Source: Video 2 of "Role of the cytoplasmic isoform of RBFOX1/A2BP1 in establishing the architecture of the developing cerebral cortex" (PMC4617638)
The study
The authors use in utero electroporation in mouse embryos to knock down this isoform, Rbfox1-iso2, in the developing cerebral cortex, and examine what it does in newly generated excitatory neurons.

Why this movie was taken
Fixed sections give only snapshots, so living cells were filmed. Progenitors of the ventricular zone were electroporated at embryonic day 14.5 with a GFP plasmid (pCAG-EGFP) plus an RNAi plasmid against Rbfox1-iso2 (pSuper-mRbfox1-iso2). Coronal cortical slices were prepared at E16.5 and imaged by confocal microscopy. Green is GFP filling electroporated cells and their progeny; it shows cell shape and position, not Rbfox1 level, and the degree of knockdown may vary between cells. There is one panel, the knockdown condition; a separate movie shows the control. The caption gives the field as upper intermediate zone to lower cortical plate; no boundary is marked in the frames. The paper gives an imaging period of about 24 h; the frame interval is not stated, and no clock or scale bar is printed.

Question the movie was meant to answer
How do the shape and position of Rbfox1-iso2 knockdown neurons change over time in this part of the cortex?

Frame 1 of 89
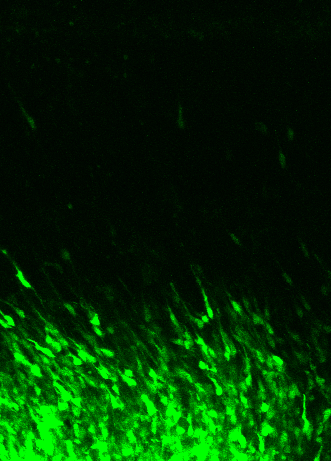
These are newborn excitatory neurons partway through their climb from the ventricular zone, where they were born, to the cortical plate, where they will form layers. Normally such cells pass through a multipolar stage in the intermediate zone, then become bipolar and follow radial glial fibres toward the pia. The leading process extends first, then microtubule motors and actomyosin move the nucleus into it, so the soma advances in steps. Cytoplasmic Rbfox1 is known from other work to bind 3′ untranslated regions and tune mRNA stability and translation, so its loss could disturb the supply of proteins this cycle needs. The movie tests whether depleted neurons can keep their polarity and advance.

Two days after electroporation, most labelled neurons crowd the deep side of the field, presumably the upper intermediate zone. At the edge of this crowd, many already have spindle-shaped somata and a pia-directed leading process; one also trails a thin process behind it. So knockdown has not prevented bipolar polarization in these cells. Only a few faint neurons lie farther out, among unlabelled cells that GFP cannot reveal. The control movie opens with a similar crowd at a similar depth, so the crowding at this moment is probably a normal cohort still arriving rather than a sign of delay.

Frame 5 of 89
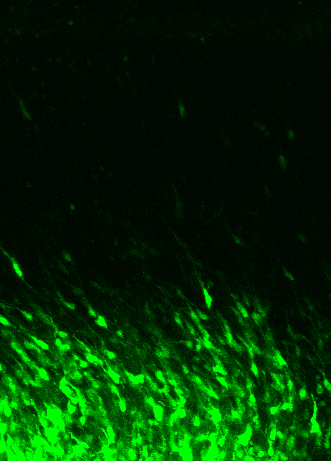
Some depleted neurons are still running the migration cycle, while many around them stay put. The neuron leading the crowd near its middle shows the order of events: its leading process appears to lengthen toward the pia while its soma holds still, then the soma stretches, moves up into the widened base of that process and becomes a compact spindle. Part of the apparent lengthening may belong to a second, fainter neuron lying ahead on the same line. The soma's step is clear and fits the usual sequence, in which the process secures a track before microtubule motors and actomyosin move the nucleus along it. A second bipolar neuron at the edge also advances along its process, trailing a thin tail. Two of the faint outer neurons move pia-ward, while two others hardly move.

Deeper in, one polarized neuron keeps its pia-directed process but its soma gains no ground. Having a leading process is therefore not enough to ensure movement. It may be in a normal pause, or nuclear movement may be weakened; so short an interval cannot tell, and knockdown strength probably differs between cells.

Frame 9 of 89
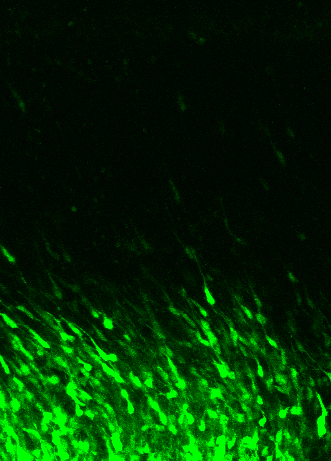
Individual depleted neurons are cycling between advance and pause. The leader near the middle of the crowd, which had just advanced, now holds its soma in place with its leading process still pointing toward the pia. Such rests are part of normal saltatory migration. The flanking bipolar neuron instead keeps advancing, its soma stretching then compacting while the trailing process thins. Several faint outer neurons also edge pia-ward, so translocation remains possible. The deep crowd also slides sideways as a body, by nearly a soma length since the start, relative to the outer tissue; this is probably the slice deforming, so only movement relative to neighbours at the same depth counts as migration.

Deeper in, one stationary neuron develops a swelling in its leading process, separated from the soma by a narrow neck. In other migrating neurons, such a swelling gathers the centrosome and organelles before the nucleus is drawn forward (PMC5532600); here no nuclear step follows yet. Probably the front is being prepared while nuclear pulling or rear actomyosin contraction lags, but ordinary pausing would look the same. A rounded neuron at the crowd's edge also gains no ground.

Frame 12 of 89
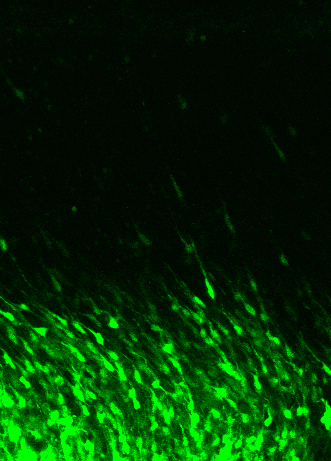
Several depleted neurons complete a nuclear step in this interval, so the transport machinery still works in at least some of them. The clearest is a faint neuron beyond the crowd: its soma leaves the base of a bent leading process, moves up into it, and the cell straightens into a spindle. A neighbour nearer the crowd advances while stretched, then rounds up compactly. Within the crowd, one bright neuron shortens its leading process as its soma draws pia-ward, leaving a touching neighbour behind.

Others stay put. The leader still rests with its process extended, and the rounded edge neuron gains no ground. One spindle-shaped neuron broadens into a triangle as it slows, which might mean weakened polarity or only a changed view of the cell. Uneven knockdown or unsynchronized cycles could both explain this mixture, because a pausing cell and a failing cell look alike over so short a time.

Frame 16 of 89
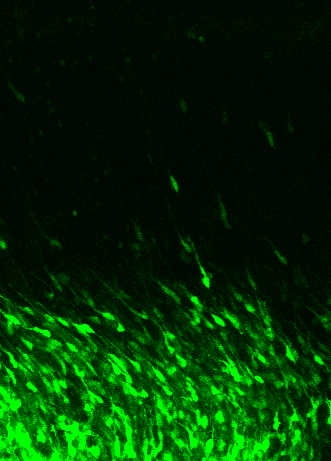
Depleted neurons that looked stalled are now completing nuclear steps, so at least some rests were pauses between cycles. The clearest is a bright neuron at the crowd's edge: its soma holds its rear position while a thick bulge extends into the leading process, then within one frame most of the cell body shifts pia-ward and becomes compact. This delay followed by rapid release fits tension building in front of the nucleus, with motors pulling and rear actomyosin contraction freeing it, although neither is imaged.

The leader behaves differently, creeping forward gradually as its soma compacts and its leading process thickens. Beside the stepping neuron, the rounded cell that had gained no ground bends its process, and a soma then appears ahead while a smaller body stays behind; this could be a nuclear step leaving a rear remnant, or two overlapping cells separating. Several faint outer neurons also advance, one shortening from a stretched form.

The triangular neuron's site now holds a spindle; if it is the same cell, its broadening was transient, which weakens the suggestion of lost polarity.

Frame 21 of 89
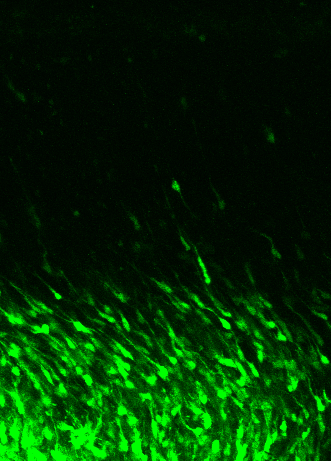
The depleted neuron heading the crowd near its middle is caught loading its cell body into the leading process. Its soma first shrinks at the base, then the process in front swells, until the cell is one thick rod, although its rear tip has hardly moved. The nucleus is probably entering the process ahead of rear release, though GFP does not resolve it.

Other neurons show that reach and soma advance are separable. A bright edge neuron keeps its soma in place while a longer, curved leading process becomes visible. Farther out, one bipolar neuron stays put and rounds up, with a thin trailing process now showing, consistent with rest. Its neighbour inches pia-ward, compacting behind a very long, thin process. Two fainter neurons also advance, one of them swinging out of a bent posture and covering about one and a half soma lengths.

The crowd itself gains little ground, its edge advancing by no more than about a soma length since the movie began. So knockdown leaves some neurons able to extend and translocate, while others rest between steps as normal migrating cells also do.

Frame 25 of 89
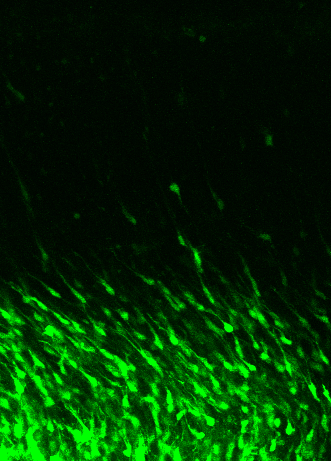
The depleted neurons at the outer edge of the crowd are now advancing by translocating their somata, several within the same interval. The leading cell carries through the loading described last time: its rod-like body condenses farther along the process and its rear end follows, consistent with rear release, probably by actomyosin contraction. As it arrives, a thin side branch begins to show at its front, as if it were probing a second direction. Behind it, another spindle appears to move pia-ward along nearly the same line, perhaps on a shared radial glial fibre. To one side, a neuron advances steadily behind a long, thin leading process, while the faint outermost cell on that flank advances by a little more than a soma length as it stretches into a slender spindle.

Progress remains uneven. The bright neuron that extended a curved process keeps its soma fixed, and a rounded, irregular neuron inside the crowd stays put. Farther out, the resting neuron keeps its trailing process and gains no ground. Because such cells hold position while neighbours move, slice drift does not explain the advances. Knockdown has not abolished translocation here; these longer rests could be normal pauses or delayed force generation.

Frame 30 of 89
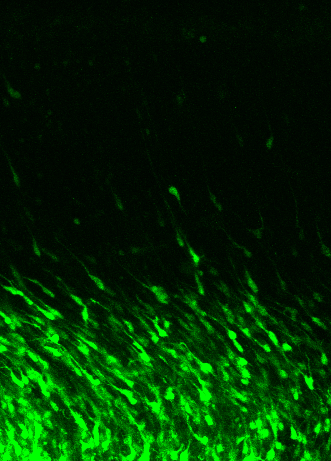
Movement is passing from the leaders to followers, while some stationary neurons rework their leading processes. At the crowd's edge, a bright depleted neuron climbs along the line of another's trailing process until the two bodies nearly touch; the front cell holds its place. They probably share a radial glial fibre, though it is unlabelled. On the flank, two faint neurons advance, and a bipolar edge neuron follows its long process. The outer neuron with the trailing process still rests. So does the leader, but its front opens into a clear fork for several frames and then shrinks back toward one arm, so a resting cell that has just completed a step can branch and begin to simplify again.

Inside the crowd, one neuron gains little ground as its leading process resolves into two prongs, which persist. Another appears to sprout short branches, though overlapping cells could mimic this. Migrating neurons normally branch transiently and then retract one branch, so this could be ordinary steering or poor process selection after knockdown. Near the edge, a neuron's soma broadens behind a long process, while a distant stationary cell reshapes into a spindle with a visible leading process. Reach and polarity thus remain adjustable during pauses.

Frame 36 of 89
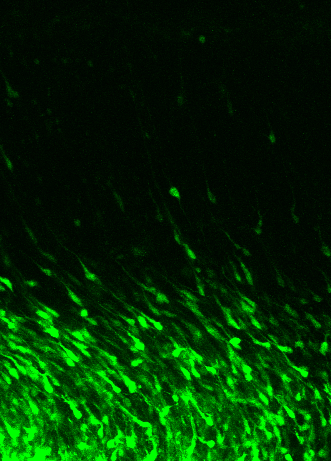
Depleted neurons are simplifying their leading processes, as cells do when one direction wins. The leader completes this: its remaining side spur goes, it becomes a clean spindle again, and its soma then edges pia-ward. A two-pronged neuron in the crowd now has one long pia-directed process, with its soma little advanced. This favours ordinary branch selection over lasting failure to choose, unless the second prong belonged to a neighbour. Near it, a curved apparent branch condenses into a separate, stationary body, so the branching I suggested there was probably overlap.

Farther out, a faint neuron with a bent process reorganizes from a triangular shape to a soma with a swelling ahead, as if preparing a nuclear step. Several faint flank neurons advance, and one outer cell seems to cover about two soma lengths, though it nearly fades midway. The follower of the pair compacts as its rear draws in, while the outer neuron with the trailing process rests with its tail intact.

At the crowd's edge, one spindle-shaped neuron progressively rounds up without advancing. It may be pausing, losing polarity or becoming unhealthy; whether it extends again will help decide.

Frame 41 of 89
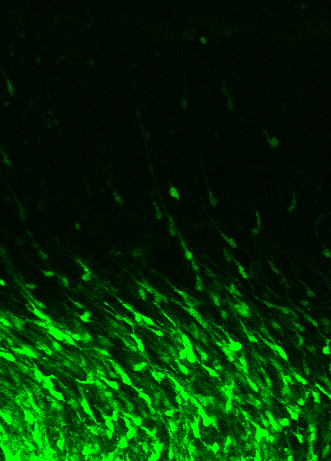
Depleted neurons are passing through several stages of the migration cycle side by side, and stages look separable even within one cell. At the crowd's edge, a neuron with a long leading process builds a swelling ahead of its soma, joined by a narrower neck, while the soma holds position. In other migrating neurons the centrosome gathers in such a swelling before the nucleus moves, so this front probably formed ahead of nuclear pulling.

Elsewhere somata do move. Deep in the crowd, a neuron closes on the one ahead until their bodies nearly touch, and several fainter outer cells advance. Neurons strung along one line near the middle strengthen the case for a shared radial glial fibre.

A compact edge neuron, probably the one that rounded up, becomes angular and appears to regain a thin pia-directed process, which favours a pause over decline, though a departing neighbour's tail could mimic it. Conversely, a far outer neuron rounds and broadens behind a bent process without advancing.

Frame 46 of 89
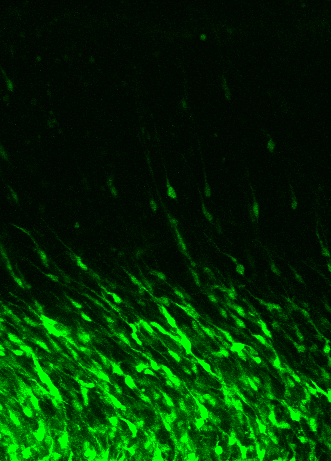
Several depleted neurons convert a prepared leading process into soma movement, while others rebuild the process during rest. Outside the crowd, a neuron with a bent process draws its soma up from the base, then straightens into a spindle with a fine process ahead, about one soma length gained. Its neighbour advances more steadily. At the crowd's edge, a swelling and the body behind it become one spindle on a very long process, as expected if the nucleus has entered the swelling, though two overlapping cells could look alike.

The long-resting outer neuron now shows a clear leading process without moving its soma, so its pause was not lasting loss of polarity. Another edge neuron rounds its soma behind a long process and waits. The far outer neuron loses its visible bent process and still gains no ground.

Inside the crowd, a bright neuron pours its body into its leading process, while an irregular neighbour stays put and shows short projections on several sides. That could be weakened polarity, or overlapping cells.

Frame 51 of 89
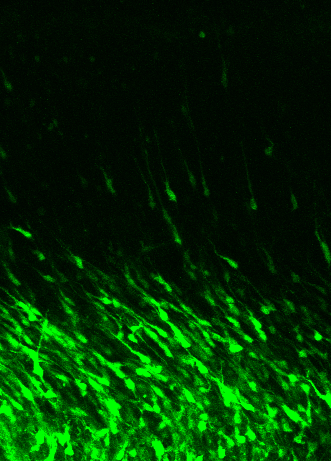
Depleted neurons that were waiting behind extended leading processes now move their somata, while one deep in the crowd redirects its reach. On the flank, a neuron's body flows into its long curved process and condenses near the front; a smaller body behind may be a remnant or another cell. The edge neuron that had rounded up stretches into a spindle as its soma enters the process, showing that its rest was a pause. A fainter neuron climbs steadily past a stationary neighbour.

In the crowd, the bright neuron draws in its rear while its front barely moves, probably through actomyosin contraction. A thin process then lengthens from that front, oblique to the neighbouring processes. This could be exploratory branching or less faithful fibre guidance after knockdown, unless an overlapping cell contributes it. Its irregular neighbour keeps several projections without advancing, a more persistent sign of weak polarity, though overlap remains possible. The far outer neuron regains a bent process but gains no ground, so reach alone still does not ensure translocation.

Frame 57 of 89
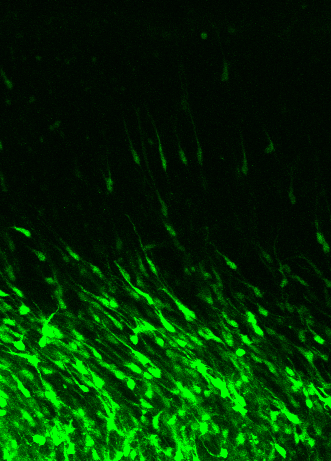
A depleted neuron deep in the crowd turns its oblique reach into a route for its soma. The process thickens first, then the cell body flows into it, pulls away from a triangular body left behind, and compacts with a fine process ahead. The oblique process was thus a working leading process, not just an exploratory branch, and the bright cell I described was probably two overlapping neurons. Its path across its neighbours' alignment could mean a different fibre or looser guidance; radial glia are unlabelled.

Beyond the crowd, several faint bipolar neurons advance alongside one another behind long processes. One of them is the long-resting outer neuron: after roughly 36 frames almost without soma movement, about 10 h if the imaging was evenly spaced, it climbs by more than a soma length. Its long rest was therefore a pause, not a permanent arrest. A bent-process cell farther out and another on the flank hold position, so drift does not explain the gain. At the edge, one neuron sends a long process beyond the crowd as its soma advances only modestly. An irregular cell within keeps its projections and stays put. Knockdown thus leaves translocation working in many cells, with failure unproven in the rest.

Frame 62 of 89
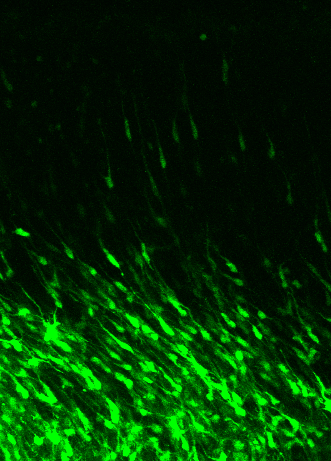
The depleted neuron that had just translocated along its oblique process now loses that single process and becomes star-shaped while its soma stays put. The process gives way to several short branches that persist, with a thin, longer one as well. So a cell that could choose a route and move its soma has reopened the choice soon after arriving. This may be unstable polarity, or normal branch exploration before the next process is selected; a bright neighbour overlapping its soma may also add to the outline. Cytoplasmic Rbfox1 loss might disturb the cytoskeletal balance that keeps one process dominant, but some control neurons at the crowd's edge also branch, so branching alone is not a mark of knockdown.

The opposite also happens: an irregular neighbour loses its projections, and compact, elongated bodies now occupy its site. Either it repolarized, or overlapping cells separated.

At the crowd's edge, a neuron draws its soma along its long process and condenses ahead, leaving a thin trailing thread, a complete nuclear step. Several faint outer neurons advance together, about a soma length each, while a bent-process cell straightens in place. Impaired polarity, if real, thus affects some cells, not all.

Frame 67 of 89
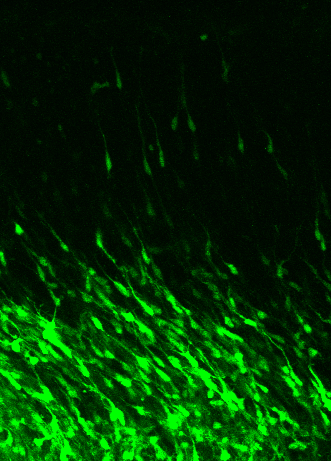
The star-shaped depleted neuron is still not settling on one dominant process. Its longer, outermost branch shortens into a tuft of fine ones, another stays extended, and its soma holds position. That persistence strengthens the case for unstable polarity, although a body now joined to its rear could be a neighbour that climbed up to it. At the crowd's edge, another neuron holds its soma below a process that now looks forked into two long, thin arms, so branching without advance may not be unique to one cell.

Translocation continues around them. An edge neuron moves its soma into the leading process and compacts, leaving a long, thin tail. Farther out, one neuron climbs steadily by between two and three soma lengths while nearby cells stay put, and a bent-process cell straightens, stretches and advances. A bright edge cell lying across the radial axis turns pia-ward in place, whereas a faint outer cell does the reverse, becoming hooked and sideways. This second change could be lost fibre guidance, but the cell's identity is uncertain.

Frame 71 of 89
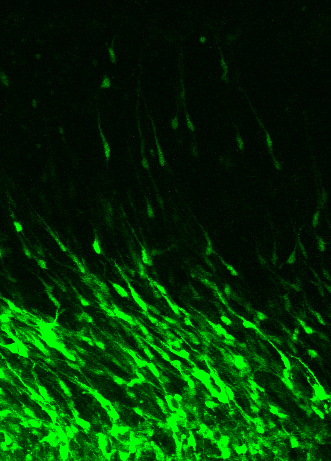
A depleted neuron at the crowd's edge resolves its fork by committing its soma to one arm. Its cell body rests at the branch point for most of the interval, then shifts quickly into one arm and becomes a spindle. This probably reflects one branch capturing nuclear pulling, and it weakens my suggestion that its branching marked unstable polarity.

The star-shaped neuron also simplifies: its tuft disappears, leaving one thick process, which then shortens and frays at its tip. Its front gains no ground while the attached rear body draws in, so either the cell is contracting its rear or a neighbour is closing up. Since it became star-shaped it has not turned any process into a route.

Deeper in, a rounded soma stretches into its leading process, as if starting a nuclear step. Farther out, a hooked process straightens into a long one without soma advance, and one faint bipolar cell climbs while its sideways neighbour merely compacts.

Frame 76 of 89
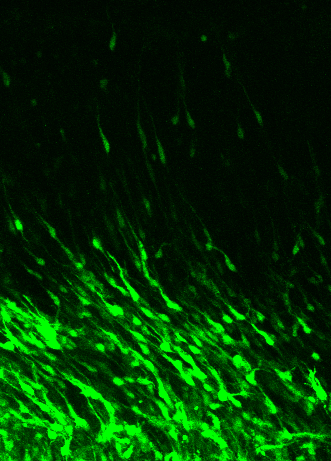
Depleted neurons at the crowd's edge are again settling on one leading process, while two deeper cells still fail to turn branches into travel. A bright spindle near the middle briefly sprouts a forked tip, then keeps one process, which lengthens and thickens toward the pia as its soma stays almost in place. This looks like ordinary branch selection, but the soma has not yet moved, so the choice is not confirmed.

Farther out, a faint neuron draws its soma a little more than one soma length up a long, thin process. It pulls away from the cell behind it, which gains no ground, so drift does not explain the separation.

The star-shaped neuron loses its frayed process and draws in its rear without clear advance of its front, as if contracting without a track, though other bright cells now crowd its outline. On the deep flank, a bright neuron's long process gives way to a spray of short branches, though the long one may have belonged to a neighbour. Nearby, a thick process appears sideways across the radial alignment; misrouting, a future axon or a cell entering focus could explain it.

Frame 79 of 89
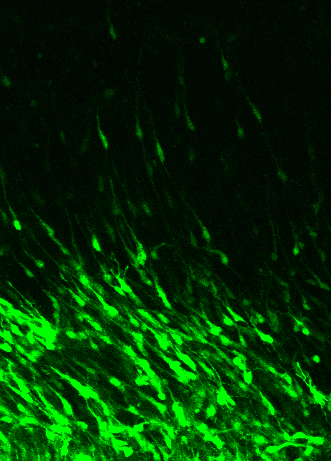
The depleted neuron near the middle that had settled on one leading process loses that choice. Its process kinks as the soma moves modestly pia-ward; by the next frame the long process is gone and several branches spread from a broad front, persisting at the end. Its selection of one process was therefore only temporary. Failure to stabilize one microtubule-rich process could explain it, as could normal re-exploration after a small advance. The cytoskeleton is not visible here, and control neurons can branch in this way too.

Beside it, one neuron condenses behind a long, thin process while the cell following it separates as a compact spindle. Farther out, a rounded neuron elongates and advances as its neighbour stays put, so translocation continues.

On the deep flank, the neuron with a spray now reaches pia-ward with a long, frayed process, but its soma gains no ground. The sideways process shortens and thickens as bodies appear along it, favouring misoriented movement over a growing axon, though a soma may simply have entered the focal plane.

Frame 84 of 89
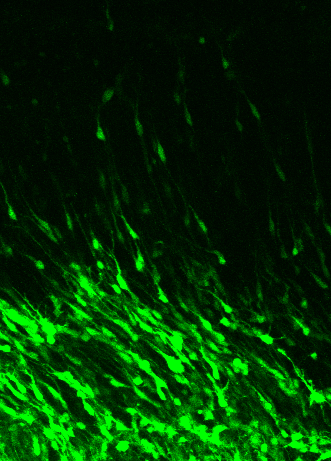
A depleted neuron near the middle of the crowd's edge recovers the polarity it had just lost. Its branches give way to one kinked process, which lengthens pia-ward as its soma edges forward only slightly. This favours normal re-exploration over lasting failure to stabilize a process, as long as the new process holds.

Where the star-shaped neuron stood, a bright neuron, probably the same one, sends out a short sideways process for a few frames and then draws it in, with its soma still in place. Deeper in, a broad soma flows into its thickening leading process and condenses ahead, while a second body with fresh short branches stays behind: probably two overlapping cells, as a remnant would be smaller. At the edge, a neuron stretches out of a tight pair and advances about one soma length, leaving its partner nearly still. Farther out, a faint neuron climbs past a resting neighbour behind a hooked process, so a bent process does not prevent translocation.

On the deep flank, the branched neuron extends its long process farther, yet its soma still holds. In this cell, reach and nuclear movement remain uncoupled.

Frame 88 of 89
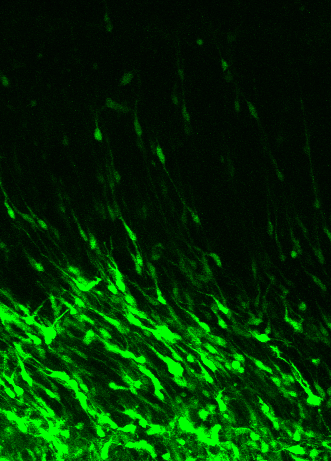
Several depleted neurons reopen the choice of direction instead of moving their somata. Deep in the crowd, a bright neuron at the former star's position, probably the same cell, sends a new process obliquely across its neighbours' alignment; the process persists and thickens while a rear process comes and goes and the soma stays put. If it is the same cell, it has now replaced its processes several times in the same place. At the edge, a spindle grows a sideways, knobbed branch that thickens until the cell bends into a hook, as if cell content were entering the new arm, unless a neighbour overlaps it. The neuron near the middle also frays its leading process into several tips, so the recovery I described was again temporary.

On the deep flank, the branched neuron loses its spray and rounds up behind its long process, still without a nuclear step. Farther out, a hooked cell resolves into two bodies, probably two neurons separating, while most faint cells hardly advance.

Unstable process choice thus recurs in some cells, yet earlier translocations show it is not universal. The control movie also contains neurons that branch and redirect at the crowd's edge, so this behaviour cannot yet be put down to Rbfox1-iso2 loss.

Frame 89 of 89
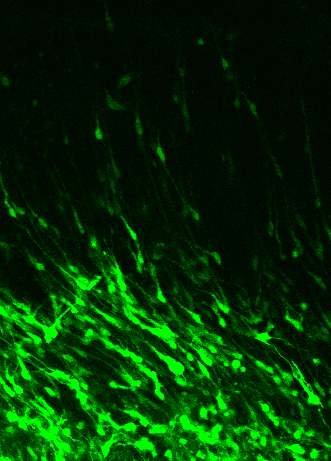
Most depleted neurons hold position over this last single interval, which fits the long rests between nuclear steps seen throughout. One exception is a bipolar neuron at the crowd's edge: its soma advances by somewhat less than its own length and compacts behind its leading process, while a nearby neuron stays still, so drift does not explain it.

Process remodelling continues without travel. The hooked edge neuron and the deep cell with the oblique process keep those shapes, so neither was a momentary fluctuation. Another edge neuron turns from a spindle into an angular body with several short projections, and a faint outer cell becomes triangular with a pia-directed point; one frame cannot show whether these last. The fraying near the middle becomes less distinct.

The movie ends with many neurons still crowded deep and only a modest number beyond them. The control slice, starting from a similar crowd, ends with roughly three times as many labelled cell bodies in the outer half of the field. Depleted neurons can polarize and translocate, but fewer of them leave the crowd here. Why is not visible: weaker process choice, weaker nuclear pulling or difficulty entering the cortical plate would all fit.

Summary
Newborn cortical neurons climb toward the pia in a cycle: a leading process extends, the soma moves into it, the rear releases, and the cell rests. Motors and actomyosin are known to drive the nuclear step, but GFP shows only its outcome. If the roughly 24 h are sampled evenly, each frame represents about 16 min.

At frame 1, most labelled depleted neurons crowd the deep side, many already bipolar, with few farther out; the control slice starts much the same. Through frames 5–30, edge neurons alternate rests with nuclear steps, while the deep crowd also slides sideways as tissue. During frames 36–57, some resting cells rebuild a process and then advance; one outer neuron moves again after about 36 frames of rest, and a deep one uses an oblique process as its soma's route. From frame 62, branching without advance becomes more noticeable: the neuron that took the oblique route turns star-shaped, while others fork, choose one arm, or branch again. Translocation continues meanwhile. By frame 89, more bipolar neurons occupy the outer region than at the start, but many labelled cells remain deep, and several bright ones are branched, hooked or angular.

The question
The movie shows how shape and position change: many depleted neurons keep or regain bipolar form and move pia-ward in steps (frames 12, 16, 21–25, 51, 62), so knockdown does not abolish polarization or translocation. Others branch without advancing (62–76), repeatedly re-choose a process (76–88), or extend one while the soma holds (79–88). The clearest difference from the control is how many neurons leave the crowd. Bright spots about the size of cell bodies in the outer half rise from 5 to 11 by frame 41 and 27 by frame 89 in knockdown, against 5 to 26 and then about 73 in the control, after correcting its tissue drift. Neurons that do move in the outer region advance at broadly similar net rates in both movies (medians about 1.2 and 1.5 pixels per frame) and pause about equally often. So in this field, reduced exit from the crowd is better supported than slower travel beyond it. This is one slice of each kind: labelling, slice health and focal depth could contribute, and overlap makes some cell identities uncertain.

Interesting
1. Branching is not peculiar to the knockdown. In the control movie, bright neurons at the crowd's edge also spread branches (control frames 74–86), and one moves its soma into an oblique process (control frames 80–89), much as the depleted neuron does (frames 51–57). Confidence is high that both occur, low about whether knockdown makes them more frequent. Counting branch lifetimes blind in many slices, with an RNAi-resistant rescue, would test it.

2. One outer depleted neuron holds its soma for about 36 frames, then advances more than a soma length (frames 16–57). A control neuron also rests, for about 25 frames, so long rests alone do not show a defect. In the companion movie of the cortical plate, a marked depleted neuron stalls for about 45 frames behind an extended process before moving again. Knockdown of the nuclear isoform also delayed swelling formation and nucleokinesis, gave stepwise migration, and left cells stranded in the upper intermediate zone and lower cortical plate (PMC4969621). A weak nuclear step is therefore a reasonable guess here too, with moderate confidence. Labelling centrosome and nucleus in both conditions would locate the failing step.

3. Neurons often line up and follow one another (frames 25, 30, 41). They may share a radial glial fibre or adhere to each other. Confidence is moderate for the alignment, low for its mechanism. Labelling radial glia and disrupting adhesion would separate these.

